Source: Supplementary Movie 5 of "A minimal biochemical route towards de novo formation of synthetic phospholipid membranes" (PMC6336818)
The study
The authors work with synthetic, cell-free lipid vesicles and FadD10, a soluble mycobacterial enzyme that uses ATP to activate fatty acids. They test whether this enzyme and single-chain precursors can be used to make phospholipid membranes. No living cells are filmed.

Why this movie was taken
It belongs to the microfluidic experiments. Giant vesicles made of a synthetic phospholipid, enclosing FadD10 (part of it labelled with Alexa Fluor 488) and ATP, are held in a PDMS chamber at 37 °C. A solution of amine-functionalized lysolipid, sodium dodecanoate, ATP and MgCl2 is supplied from just after the first image and enters the chamber by diffusion. Osmolarities inside and outside were matched. Single greyscale panel, spinning disk fluorescence; the channel is not stated for this file but is probably Texas Red DHPE, a membrane dye. Intensity is shown on a logarithmic scale. Frames are 5 min apart for 10 h; printed clock in h:min; scale bar 20 µm.

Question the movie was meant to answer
Does the appearance of the vesicles change while precursors are supplied, and if so how and when?

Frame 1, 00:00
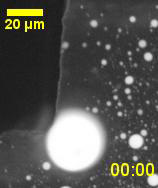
This cell-free system couples an enzyme to a membrane. FadD10 enclosed in phospholipid vesicles should use ATP and Mg²⁺ to convert dodecanoate into dodecanoyl-AMP, whose activated acyl group can react with the amine of the lysolipid to give a two-chain, amide-linked phospholipid. Both single-chain precursors can partition into bilayers, whereas the two-chain product should stay there and add area. With osmolarities matched, extra area without extra volume would be expected to make a taut sphere floppy, or to be stored as folds, tubes or buds. Precursors inserting directly, or acting as detergents, could also change the membrane, so this movie alone cannot prove synthesis.

At 00:00, before feeding, the vesicles are round and separate, as expected for closed membranes with little spare area. One giant vesicle, about 32 µm across, rests against the corner of a PDMS structure, among many vesicles ranging from about 8 µm to below a few micrometres. No tubes or buds are resolved. The vesicles appear as filled discs rather than rims. That would suit labelled FadD10 in the lumen, but out-of-focus membrane dye on a saturated logarithmic scale could look similar, so brightness cannot yet be assigned to membrane or enzyme.

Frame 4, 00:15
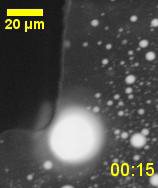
The vesicles show no clear membrane response in the first 15 min of supply. They remain round and separate, without resolved tubes or buds, and most small ones hold their positions relative to their neighbours. A few small vesicles join this layer by 00:05 and stay there, probably having settled or diffused in from the surrounding solution rather than having formed here.

The giant vesicle looks dimmer, and its bright disc is a few micrometres narrower, mainly between 00:10 and 00:15. This is not good evidence of shrinkage or lysis: the smaller vesicles dim, blur and broaden slightly in the same step, as a shift in focus would cause, with bleaching possibly adding to the dimming.

The lag fits a delivery limit. The lysolipid and dodecanoate must diffuse in, and probably accumulate in the bilayers, before much lipid can form. Synthesis too slight to change shape cannot be excluded.

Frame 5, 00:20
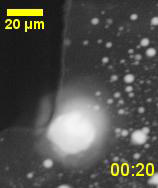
The giant vesicle loses its taut, round form, the first clear membrane response. Within one 5 min step its compact bright body becomes angular and uneven inside, about 26 by 23 µm, with a broad blurred region on the side away from the PDMS corner and a faint rounded lobe below. The small vesicles blur slightly further, so focus adds to the softness, but they stay mostly round, and blur alone would not make one vesicle angular.

The vesicle has probably gained membrane area for its volume and folded or bulged out of the focal plane. Body and blurred region together still span about 31 µm, so this is redistribution rather than clear shrinkage. In companion movies of the same system, giant vesicles throw out tubes at 00:15 to 00:20, and in one of them these become lobes, as area gained without volume would. New amide-linked phospholipid could supply that area, but so could direct insertion of dodecanoate and lysolipid. Partial leakage caused by these surfactants is also possible, because a blurred outline gives no volume.

Its early response may reflect size: a larger lumen holds more FadD10 per membrane area. Equally, folds in the small vesicles may be too fine to resolve.

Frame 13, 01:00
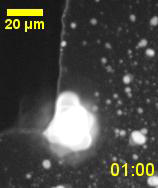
The giant vesicle keeps remodelling into several large lobes rather than dispersing, which favours excess membrane area over wholesale lysis. By 00:25 a rounded lobe bulges from its side away from the PDMS. That lobe then becomes less prominent, while another extends along the wall by 00:35 and persists, reaching about 13 µm wide. After 00:40 the changes are slower. The body now draws to a point at the PDMS corner, as a slack membrane moulded against the wall would.

Some smaller vesicles remodel too. The 8–9 µm neighbour loses its round outline by 00:25, and at 01:00 its bright body is oval, shifted about 3 µm, with a fainter lobe where it had been. A few other vesicles look elongated or carry a faint lobe, though most of the smallest stay round. Buds would look like this, and so might membrane spreading on the chamber floor.

The giant's upper lobe has a bright rim around a dimmer interior. Membrane dye would give that, but in a companion movie labelled FadD10 itself moves from lumen to membrane once precursors are supplied, so a rim alone does not identify the label. The sudden gain in brightness and sharpness at 01:00 accompanies sharpening of the PDMS edge, so it probably reflects focus. Membrane gain fits FadD10-driven synthesis, but precursor insertion remains possible.

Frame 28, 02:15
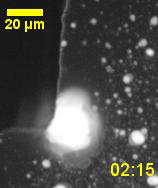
The giant vesicle redistributes its membrane gradually rather than sprouting more lobes, as a slack membrane still gaining area could. Its wall-side lobe widens from about 12 to 18 µm by 01:50, and the notch between lobe and body smooths into one bell-shaped outline. The lobe keeps a bright rim and dimmer interior while it broadens, so it is probably an inflated, membrane-bounded compartment beside a denser, folded or nested body.

Between 02:00 and 02:15 the lobe and the free side lose their sharp edges, and the tip at the PDMS corner pulls back by a micrometre or two. Neighbouring vesicles stay sharp, so the membrane has probably shifted or bulged out of the focal plane. The structure persists, which argues against rapid solubilisation by the precursors.

Most small vesicles barely change. The 8–9 µm neighbour's oval body becomes rounder, from about 1.6 to 1.3 times as long as wide, but its fainter side lobe persists, so its early deformation is only partly reversed. Lobe growth fits FadD10-driven lipid synthesis, but precursor insertion, water entry or unfolding of stored membrane could also enlarge it.

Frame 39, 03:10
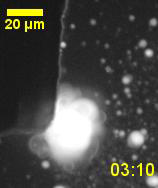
The giant vesicle now spreads membrane into several separate, thin-rimmed compartments, so the smooth remodelling seen up to 02:15 was only a phase. As the broad wall-side lobe fades, a small ring becomes visible there by 02:25 and is about 8 µm across and sharp by 03:00, but by 03:10 only blurred, overlapping lobes remain in its place. Bulges appear on the free side from 02:40 and past the PDMS corner by 02:50, the latter reaching about 11 µm. A brighter compartment, about 16 µm wide, also emerges from the body.

The bright rims and dimmer interiors place the label at membranes, as lipid dye or membrane-bound FadD10. The faintest compartments may be single or few bilayers separating from a multilamellar or nested body, with water filling them. FadD10-driven lipid synthesis could supply the area; precursor insertion or swelling of stored vesicles could too. Whether they remain connected is unresolved.

The 8–9 µm neighbour has a nearly round body but keeps its faint side lobe. Many of the faintest vesicles become harder to see, which focus, bleaching, drift or dissolution could explain.

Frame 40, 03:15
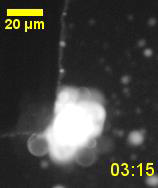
The giant vesicle's outlying membrane now appears as discrete, round, thin-walled compartments, a form that fits excess area being parcelled into buds or daughter vesicles. The bulge past the PDMS corner, irregular at 03:10, is now a clean ring about 12 µm across. On the free side, where only faint arcs were seen, rings of about 11 and 5 µm lie against the body. Their circular outlines suggest the compartments are inflated and fairly taut, while the dense body stays lobed, with a shoulder extending a few micrometres farther from the wall.

Focus contributes: small vesicles across the field dim and blur together, while spots along the PDMS wall sharpen, so a different plane is probably being sampled. Some rings may therefore have existed already, and the small vesicles' fading is not evidence of dissolution. Lipid made via FadD10, inserted precursors, or release of nested vesicles could all supply these compartments; necks to the body are not resolved.

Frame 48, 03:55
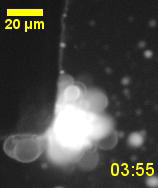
The giant vesicle's membrane keeps spreading outward as inflated compartments, now in nested or overlapping layers. Past the PDMS corner, the single 12 µm ring is joined by a second outline by 03:30, and the pair grows to about 21 by 16 µm around a ring of about 14 µm. A ring of about 11 µm appears on the free side by 03:20 and stays, while lobes creep several micrometres along the wall. The small vesicles stay about as sharp throughout, so this growth is real rather than the focus effect I allowed for at 03:15.

Such expansion needs enclosed volume as well as membrane, so fluid probably enters from the body through unresolved necks, or from outside. The body's free-side lobe holds an inner membrane arc from 03:30 to 03:50, which suggests nested vesicles. By 03:55 it has abruptly become a blurred cone, probably by shifting or opening.

The 8–9 µm neighbour, which deformed in the first hour, puts out no such compartments. It looks round but is now out of focus, so a faint lobe could be hidden. Large inflated compartments are therefore not a uniform response. Synthesis via FadD10 and release of stored membrane both remain possible.

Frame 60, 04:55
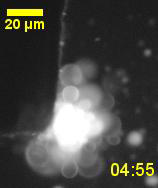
The giant vesicle has become a cluster of thin-walled compartments, and the outlying ones stay mobile. The nested pair past the PDMS corner is still extended at 04:05, with small bright bodies crowded between its walls. By 04:10 an outer wall with similar bodies and an inner ring lies against the main body. Its nested form suggests that the same pair has been pulled back through an unresolved connection, though replacement by another compartment cannot be excluded.

On the free side, a thin-walled compartment comes into view at 04:15 to 04:20 and stays pressed against the cluster, about 10 µm wide. A small bright free body touches it at 04:30 to 04:35 without visibly changing it. Another free-side compartment is repeatedly drawn to a point, suggesting tethering or adhesion.

Growth elsewhere is slower. The uppermost wall-side compartment widens from about 9 to 12 µm, and a ring below the body reaches about 9 µm by 04:45. The bright 8–9 µm compartment between keeps its size, so inflation is selective.

The bright skirt around the body thins meanwhile, which favours unfolding or release of stored membrane, with bleaching or focus possibly contributing. Lipid made via FadD10 could still add area. The 8–9 µm neighbour keeps its size.

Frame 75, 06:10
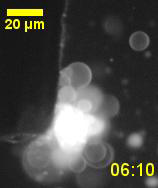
The cluster releases what is probably a daughter vesicle, so budding seems to have gone as far as separation. The thin-walled, 10–11 µm compartment held against the free side since about 04:20 shifts outward by 05:20. By 05:25 it is a separate, round ring of 11–12 µm with a brighter spot inside, possibly an enclosed vesicle. It then drifts more than 30 µm from its 05:20 position by 06:10, hardly changing size. No tether is visible, and free movement suggests that its connection was cut or its adhesion lost. About an hour of contact before release makes a passing vesicle unlikely, though a nested or merely adherent vesicle escaping whole would look much the same. A different free vesicle, faint and with a bright companion nearby, does pass the cluster at 05:00.

The remaining compartments keep inflating and rearranging. The uppermost widens from 12 to about 14 µm and moves off the wall as smaller ones appear beside it. The one past the PDMS corner expands, and nested rings of about 12 and 15 µm sharpen below. The 8–9 µm neighbour keeps its size. FadD10-driven synthesis could supply this area, but stored membrane remains an alternative.

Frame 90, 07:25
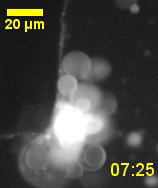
The cluster keeps inflating its outlying compartments and pushing them away from the dense body. The uppermost one widens from about 14 to 16.5 µm. The bright one below it now grows too, to nearly 11 µm, rounds up and moves about 5 µm along the wall. A compartment beside the uppermost, until now a faint blur, brightens by 06:50, perhaps rising toward the focal plane rather than forming there. The wall-side partitions beside the uppermost vanish only between 07:10 and 07:25, through displacement or fusion. The nested outer ring shrinks slightly, so growth remains selective.

The vesicle released earlier probably drifts out of view, last seen at about 06:20 as a round ring near a second free vesicle. That second one, oval and about 14 by 11 µm, then stays in the surrounding solution, tumbling with a small bright companion that keeps close to it. Its oval outline suggests spare membrane area for its volume, and the companion may be a bud or an adherent vesicle. Its origin is not shown.

The 8–9 µm neighbour keeps its size, and FadD10-driven synthesis and released stored membrane both remain possible.

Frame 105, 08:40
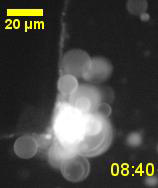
The cluster loses its largest compartment in one abrupt step, so outward growth now competes with rupture or detachment. The thin-walled compartment past the PDMS corner is still about 30 µm across at 08:15, with small spots shifting inside, as in a fluid lumen. At 08:20 it is gone, and a much smaller, irregular, blurred outline trails between the body and the round 13 µm vesicle that had lain within it. By 08:25 that vesicle sits about 6 µm farther out, with hazy material between it and the body. Bursting of the outer membrane, its remnant collapsing toward the body, fits best. If the two merely overlapped, the large one could instead have drifted off whole. Tension from inflation or surfactant precursors could cause bursting.

Other parts shift in the same step. The nested pair below begins moving about 7 µm into the vacated space, an 8 µm ring appears on the free side, and the free-side lobe, which displaced the pair by 07:50, loses an oval inner compartment and shows several membrane arcs instead. Focus on the surrounding vesicles does not change, so the compartments are probably mechanically linked or pressed together.

The uppermost compartment barely grows, so inflation remains selective. The 8–9 µm neighbour keeps its size. Neither FadD10-driven synthesis nor release of stored membrane is excluded.

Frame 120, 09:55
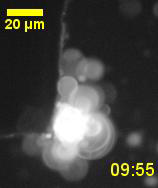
The cluster keeps remodelling near the end of supply, but compartments now draw inward as well as inflate. The free-side lobe gains only 1–2 µm, while an inner membrane arc expands about 3 µm toward its rim, as if a nested vesicle were filling the lumen. The compartment below the body also spreads about 3 µm past the PDMS corner.

The uppermost compartment loses its single round outline: a small cap with a bright edge appears by 08:55, and by 09:55 a vesicle of about 10 µm sits over a dimmer remnant. Division, emergence of an enclosed vesicle, or overlap could explain this.

The 13 µm vesicle beyond the corner moves steadily back about 4 µm, so it is probably still tethered or adherent. It and the nested pair blur, probably leaving focus.

The dense body persists, and the 8–9 µm neighbour keeps its size. Remodelling began by 00:20 and is still under way, but whether FadD10-made lipid drives it needs chemical or no-enzyme controls.

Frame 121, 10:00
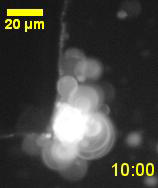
The cluster is nearly static over this last 5 min step, so its rearrangement is slow by now, without the abrupt losses seen earlier. The free-side lobe keeps its size and its nested membrane arcs, while the uppermost compartments crowd together by about 1 µm, as loosely held, fluid membranes can. Far from the cluster, a bright body of about 5 µm shows beside the faint free vesicle. It is probably the companion seen with that vesicle for hours, turned back into view, rather than a new bud.

After 10 h, one round vesicle of about 32 µm has become an assembly over 70 µm long, with thin-walled compartments around a dense core of about 18 µm. They persist as closed outlines, so the precursors have not dissolved the membrane. In the companion control, fed an unreactive lysolipid, vesicles instead merge or spread and mostly vanish between about 04:30 and 06:30, so reaction of the lysolipid probably helps membranes survive here. The lasting spread fits phospholipid made via FadD10, though an initially nested or multilamellar vesicle could supply part of the area. The 8–9 µm neighbour, which deformed in the first hour, ends as one round-looking vesicle, so the extent of the response differs between vesicles.

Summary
FadD10 enclosed in phospholipid vesicles should activate dodecanoate with ATP, letting it join the amine lysolipid into a two-chain lipid that stays in the membrane. Extra area without matching volume would make a vesicle slack.

The giant vesicle, round and about 32 µm across at 00:00, stays round until 00:15, probably while precursors diffuse in. By 00:20 it is irregular, and by 01:00 it is lobed. Its 8–9 µm neighbour deforms by 00:25 and at 01:00 is an oval body beside a fainter lobe, which persists at 03:10. From 02:25 the giant vesicle spreads thin-walled compartments, some nested or overlapping, that inflate and rearrange. One nested pair past the PDMS corner is apparently pulled back against the body by 04:10. A compartment held against the cluster for about an hour separates by 05:25 and drifts away, probably a daughter vesicle. Another compartment reaches about 30 µm, then is lost between 08:15 and 08:20, most likely by bursting. At 10:00 the assembly exceeds 70 µm, around a dense core of about 18 µm.

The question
Yes, the vesicles' appearance changes, and for the giant vesicle the movie answers this clearly. The taut sphere at 00:00 is deformed by 00:20, lobed at 01:00, surrounded by thin-walled compartments at 03:55, more widely spread at 07:25, and a persistent multi-compartment assembly at 10:00. Companion movies with the reactive lysolipid show the same sequence of early deformation, then thin-walled compartments that last.

For the smaller vesicles the answer is partial: several deform or gain a faint lobe by 01:00, but after 03:15 they are out of focus, so their later fading is not evidence of dissolution.

The cause is not answered by this movie alone. In the companion control with an unreactive lysolipid, vesicles merge or spread and mostly vanish by about 06:30, so mere insertion of that lysolipid does not give a lasting cluster. Irregular vesicles and faint patches occur early in that control too, so the first-hour deformation is weaker evidence of synthesis than the persistence is. The control lysolipid also differs in chemistry, its display clips faint signal, and no control without enzyme or ATP was seen. Unfolding of stored membrane remains possible. Only one giant vesicle is followed here.

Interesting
1. The compartment past the PDMS corner is about 29 µm across at 07:25, nearly as wide as the original vesicle, while many others persist. If it is roughly spherical, the assembly's total volume has probably grown, so water may enter as precursors or products cross the membrane. Its sudden loss at 08:20, with neighbouring compartments shifting in the same step, would suit a tense membrane bursting. Confidence is low to moderate, because flattening is unseen. Confocal stacks with an impermeant lumen dye would test it.

2. The dense core persists while its surroundings become thin-walled, and inner membrane arcs recur. The giant vesicle may have begun nested or multilamellar, with precursors peeling its layers apart. Confidence is moderate. Comparing vesicles of measured lamellarity, with and without FadD10, would separate unfolding from synthesis.

3. The bright rims need not be lipid dye alone. In a companion movie, labelled FadD10 moves from the lumen to the membrane within about 30 min of supply, so enzyme could sit where new lipid is made. Confidence that this contributes to the rims here is low, because the channel is not stated. Recording the Texas Red and Alexa Fluor 488 channels together would test it, and would show whether daughter vesicles inherit enzyme.

